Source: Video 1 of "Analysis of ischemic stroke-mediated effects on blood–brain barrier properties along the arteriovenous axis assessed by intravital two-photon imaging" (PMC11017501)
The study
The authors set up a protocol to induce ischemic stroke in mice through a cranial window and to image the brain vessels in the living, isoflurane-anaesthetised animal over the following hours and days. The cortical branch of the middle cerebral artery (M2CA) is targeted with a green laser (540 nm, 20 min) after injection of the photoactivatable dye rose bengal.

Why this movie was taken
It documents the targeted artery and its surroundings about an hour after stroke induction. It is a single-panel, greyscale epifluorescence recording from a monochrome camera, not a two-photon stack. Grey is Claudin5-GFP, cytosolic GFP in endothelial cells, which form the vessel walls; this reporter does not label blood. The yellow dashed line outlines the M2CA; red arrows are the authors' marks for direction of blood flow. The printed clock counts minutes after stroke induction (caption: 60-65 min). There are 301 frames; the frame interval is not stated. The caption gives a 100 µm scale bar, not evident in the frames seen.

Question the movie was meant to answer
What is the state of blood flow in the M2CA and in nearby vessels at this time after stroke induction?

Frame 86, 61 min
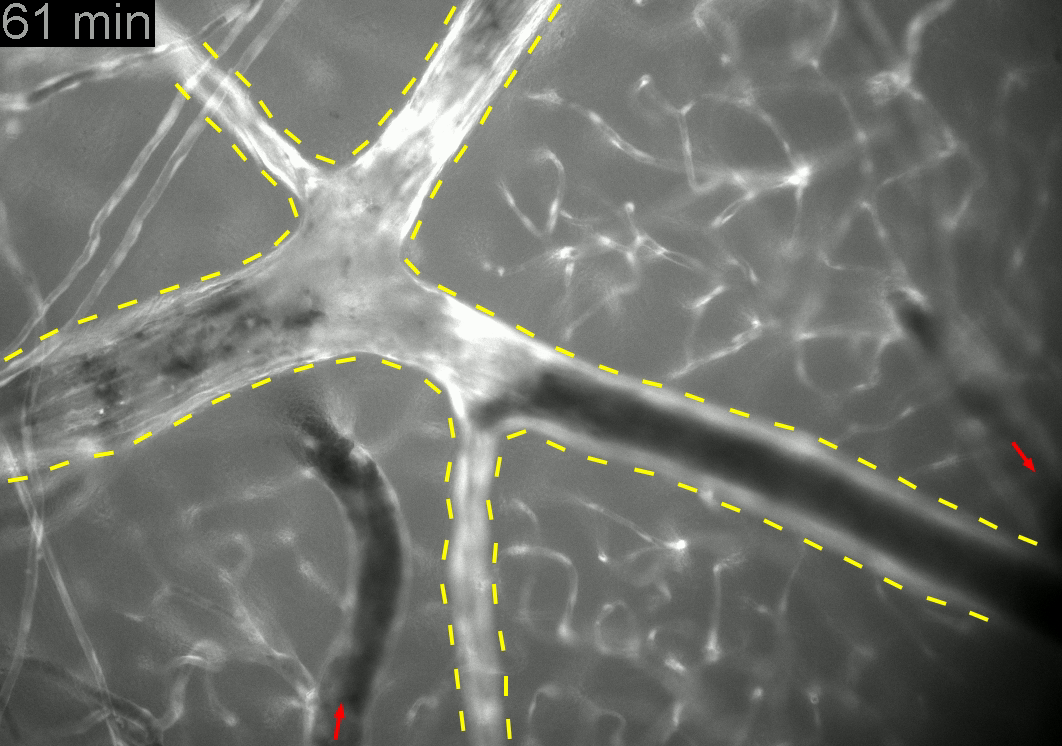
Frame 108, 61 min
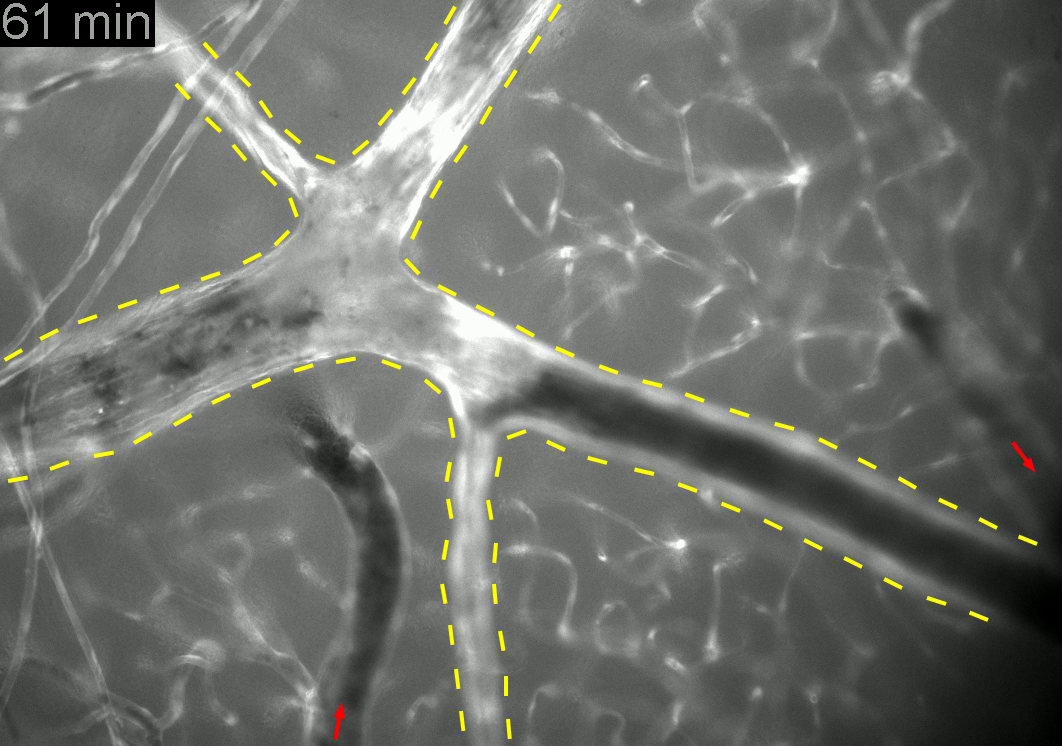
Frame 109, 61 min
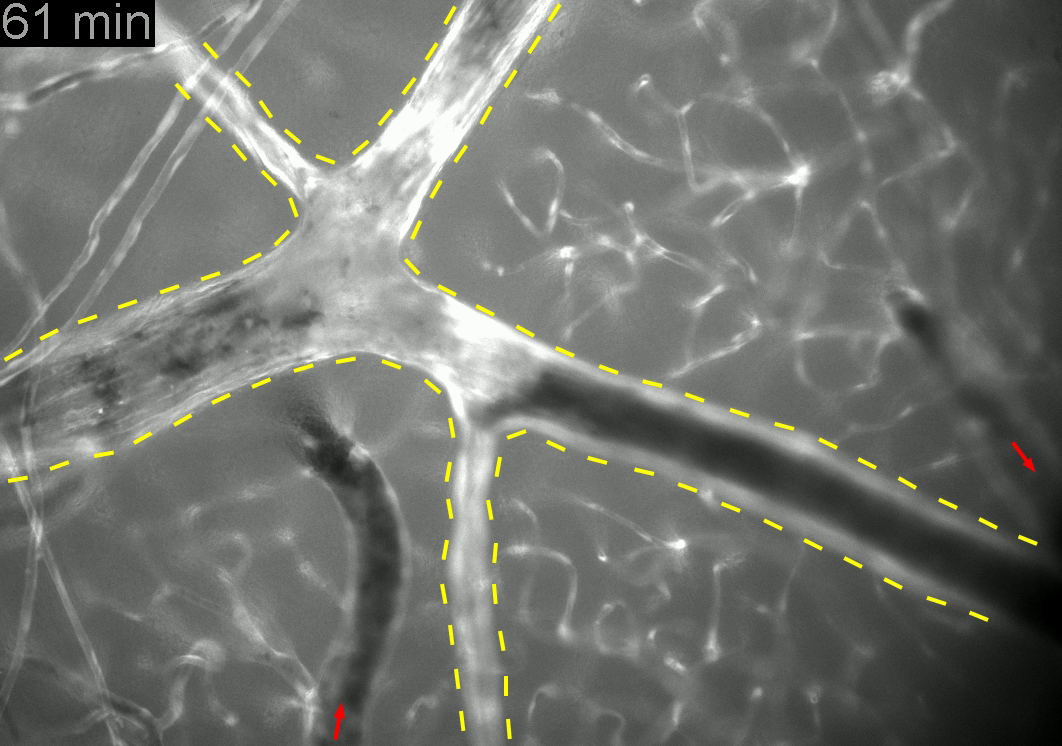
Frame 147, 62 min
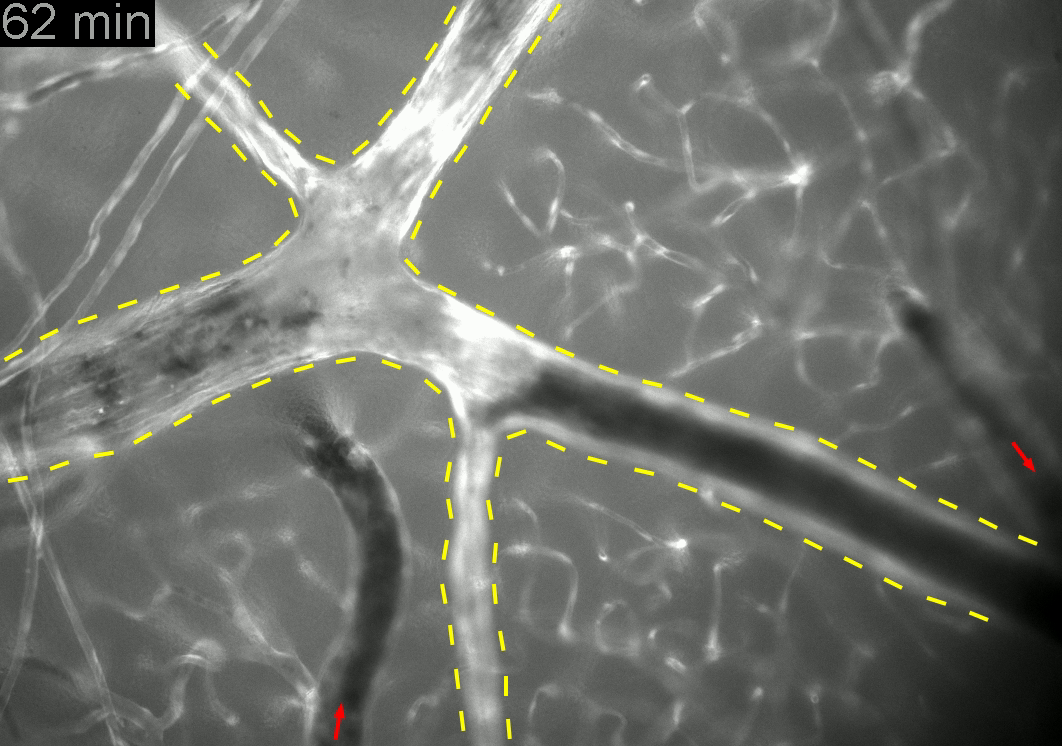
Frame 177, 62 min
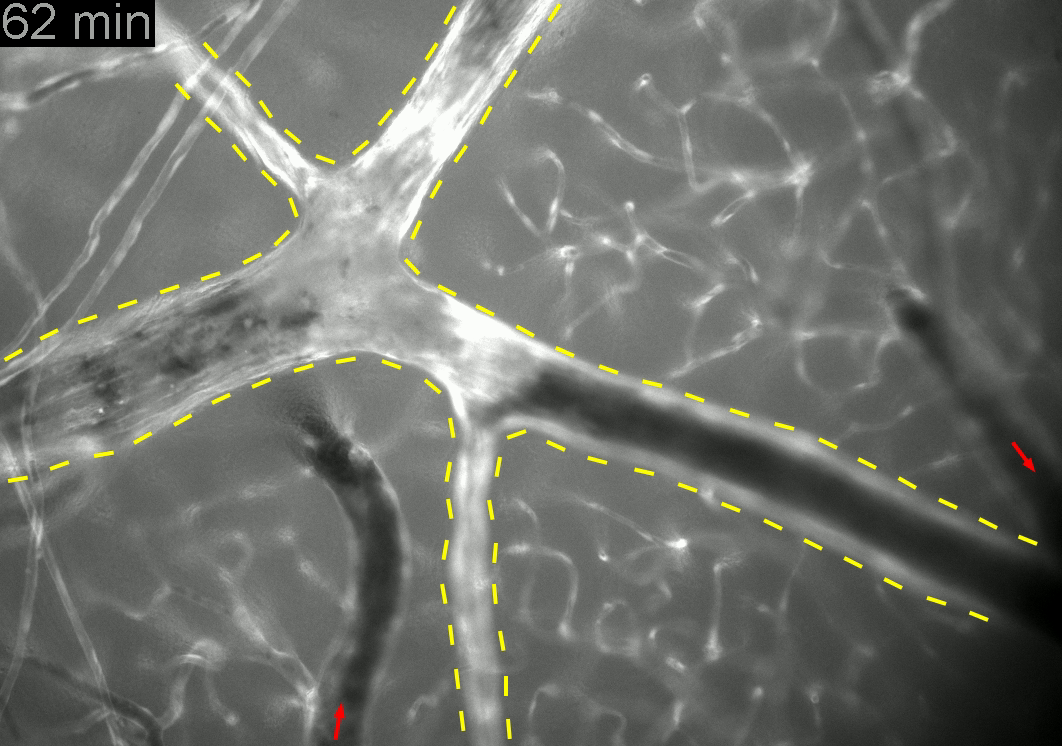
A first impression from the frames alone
Red cells leave the dark branch of the blocked M2CA in separate bouts through the side branch, while the trunk stays fixed. Seen: dark packets and a compact plug move along the side branch away from the junction. They start after a near standstill around frame 86, stall in the 62nd minute, restart around frame 177 and fade by about frame 223. The dark branch's texture creeps toward the junction during the first bout, while the trunk patches hardly move. Inference: a narrow path past the clot opens and closes, or the pressure across it changes in steps. If the trunk is the normal supply, the dark branch is being emptied backward, perhaps by collateral pressure. Intermittent rather than steady flow through a nominally occluded bifurcation is not mentioned in the background. Alternatives are platelet emboli temporarily plugging the side branch, distal arteriolar tone changing, or systemic pressure swings.

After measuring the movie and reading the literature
Blood slips past a brain clot in bursts
In one mouse, an hour after a brain artery was declared blocked, blood still crept along one branch toward the clot and slipped into a small side branch in two sudden bursts separated by a near-standstill of about half a minute, before it stopped.

What cannot be tested comes first: there is no pressure trace, platelet label, pre-stroke flow direction for this mouse or view of the far vessel ends. Cause and supply direction are therefore inference, and everything rests on one junction in one animal.

The authors call the M2CA stalled an hour after photothrombosis and place flow arrows only on neighbours. The trunk is indeed still: the tracker gives zero there in every phase. Two branches meeting at the clot are not. Kymographs along the dark, red-cell-filled branch and down the side branch show flow that decays to near-standstill by frame 55, restarts at 84-85, continues for about 50 s, stalls at 140-172, restarts at 173-174, slows after 200 and ends near 257. Two brief pulses at 39-40 and 50-51 precede the bouts. None of 262 well-correlated windowed velocities points back; scattered negative single-frame pairs, mostly in fast flow, remain.

The dark branch moves toward the junction in 2 of 2 bouts (38.5 and 10.3 px) and also early (15 px), and rests in 2 of 2 standstills. No forward motion is detected there during the late, weak side-branch creep.

Tissue does not jerk at onsets, and a neighbour moves without a comparable jump at 173, 194 and 200. That control is unclear at 50 and 84 and untested at 39. The neighbour speeds up with bout one but slows through bout two; some other vessels correlate positively, two negatively. A systemic cause is weakened, not excluded.

Sudden onset, slower decay, packets leaving at both restarts and a mouth tongue that changes in both bouts favour local resistance at or beyond the clot edge, about 55%. Against it, the tongue gets thinner while flow is fast, does not change in the early flow, no plug was identified, and vessel width shows no step.

Whether the dark branch is emptied backward by collaterals is undecided. If it is the feeding limb, this is forward leakage past a clot.

Video 2's partly open branch, in another mouse, shows one-way drift without clear bouts: bouts 0 of 1.

The route is known from rodents and, nearest, from patients, where retrograde flow may pass forward into a side branch. Unstable photothrombi shed pieces, and cyclic flow reductions are known at stenoses (abstract only). What is left is one case of seconds-scale bouts at a nominally occluded pial bifurcation: a new case of a known kind.

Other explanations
1. Systemic pressure, breathing or anaesthesia swings (about 17%). For: the neighbouring vessel rises from about 8 to 15 px/frame near frames 84-90; activity rank correlations with the side branch 0.57 (that vessel), 0.55 (bottom left), 0.42 (a capillary), 0.27 and 0.25 (upper right). Against: the neighbour slows from about 5 to 2 px/frame through bout 2; two right-hand vessels correlate -0.24 and -0.15; no tissue jerk. Decisive test, arterial pressure, cannot be run.
2. Distal or collateral arteriolar tone (about 20%). For: could give multi-second stalls; side-branch outer width falls slowly from 46.5 to 45.0 px. Against: onset in a frame or two is fast for smooth muscle; no width step at restarts; dark lumen 47.5-48.5 px. Tone outside the view is untested.
3. Embolus or leukocyte plug inside the side branch: sub-case of the favoured local resistance, not separable from a valve at the mouth.
4. Motion, focus, bleaching or splices (under 5%): still trunk and one-way displacement speak against it; jumps at 39, 50 and 84 lack a clean dropped-frame control.
5. The dark branch is the open feeding limb and blood leaks forward past the clot (about 50%): it changes 'emptied backward', not the bouts.

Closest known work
Nearest opened: PMC8795216 (passages), CT angiography in 30 patients, which states that collateral flow can go 'retrogradely and then anterogradely through a side branch'. Same: the proposed route. Differs: coarse human imaging; the passages read show no seconds-scale stop-and-go.
PMC7067739 (opened, passages): reversed flow in rat MCA branches after distal MCA occlusion, failing over hours in aged rats; no bouts in the passages read.
PMC11526934 (opened, passages): reversed MCA-branch flow in mice to 7 d; discusses capillary stalls.
PMC11277306 (opened, passages): distal MCA photothrombus recanalizes in about 417 s and pieces reach penetrating arteries; whole-vessel, not repeated bouts.
PMC10942987 (opened, passages): arteriolar vasomotion loss and no-reflow; bears on rival 2.
PMC13375435 (abstract in search only): Folts cyclic flow reduction by platelet thrombus at a stenosis.
Left as new: seconds-scale stop-and-restart seen at single-vessel resolution at one nominally occluded pial bifurcation.

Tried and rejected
Motion or splice explanation: not supported, with gaps in the control at 39, 50 and 84. Systemic pressure from other vessels: mixed, not excluded. Blockage position from vessel width: no step seen. Flow conservation between branches: not used, because fast speeds are aliased. First dark-lumen edge measure picked the wrong edges and was replaced by FWHM. First slow velocimetry of the dark branch gave r below 0.2 in slow windows and was replaced. Whole-region frame differences in Video 2 were flat and insensitive; kymographs replaced them.

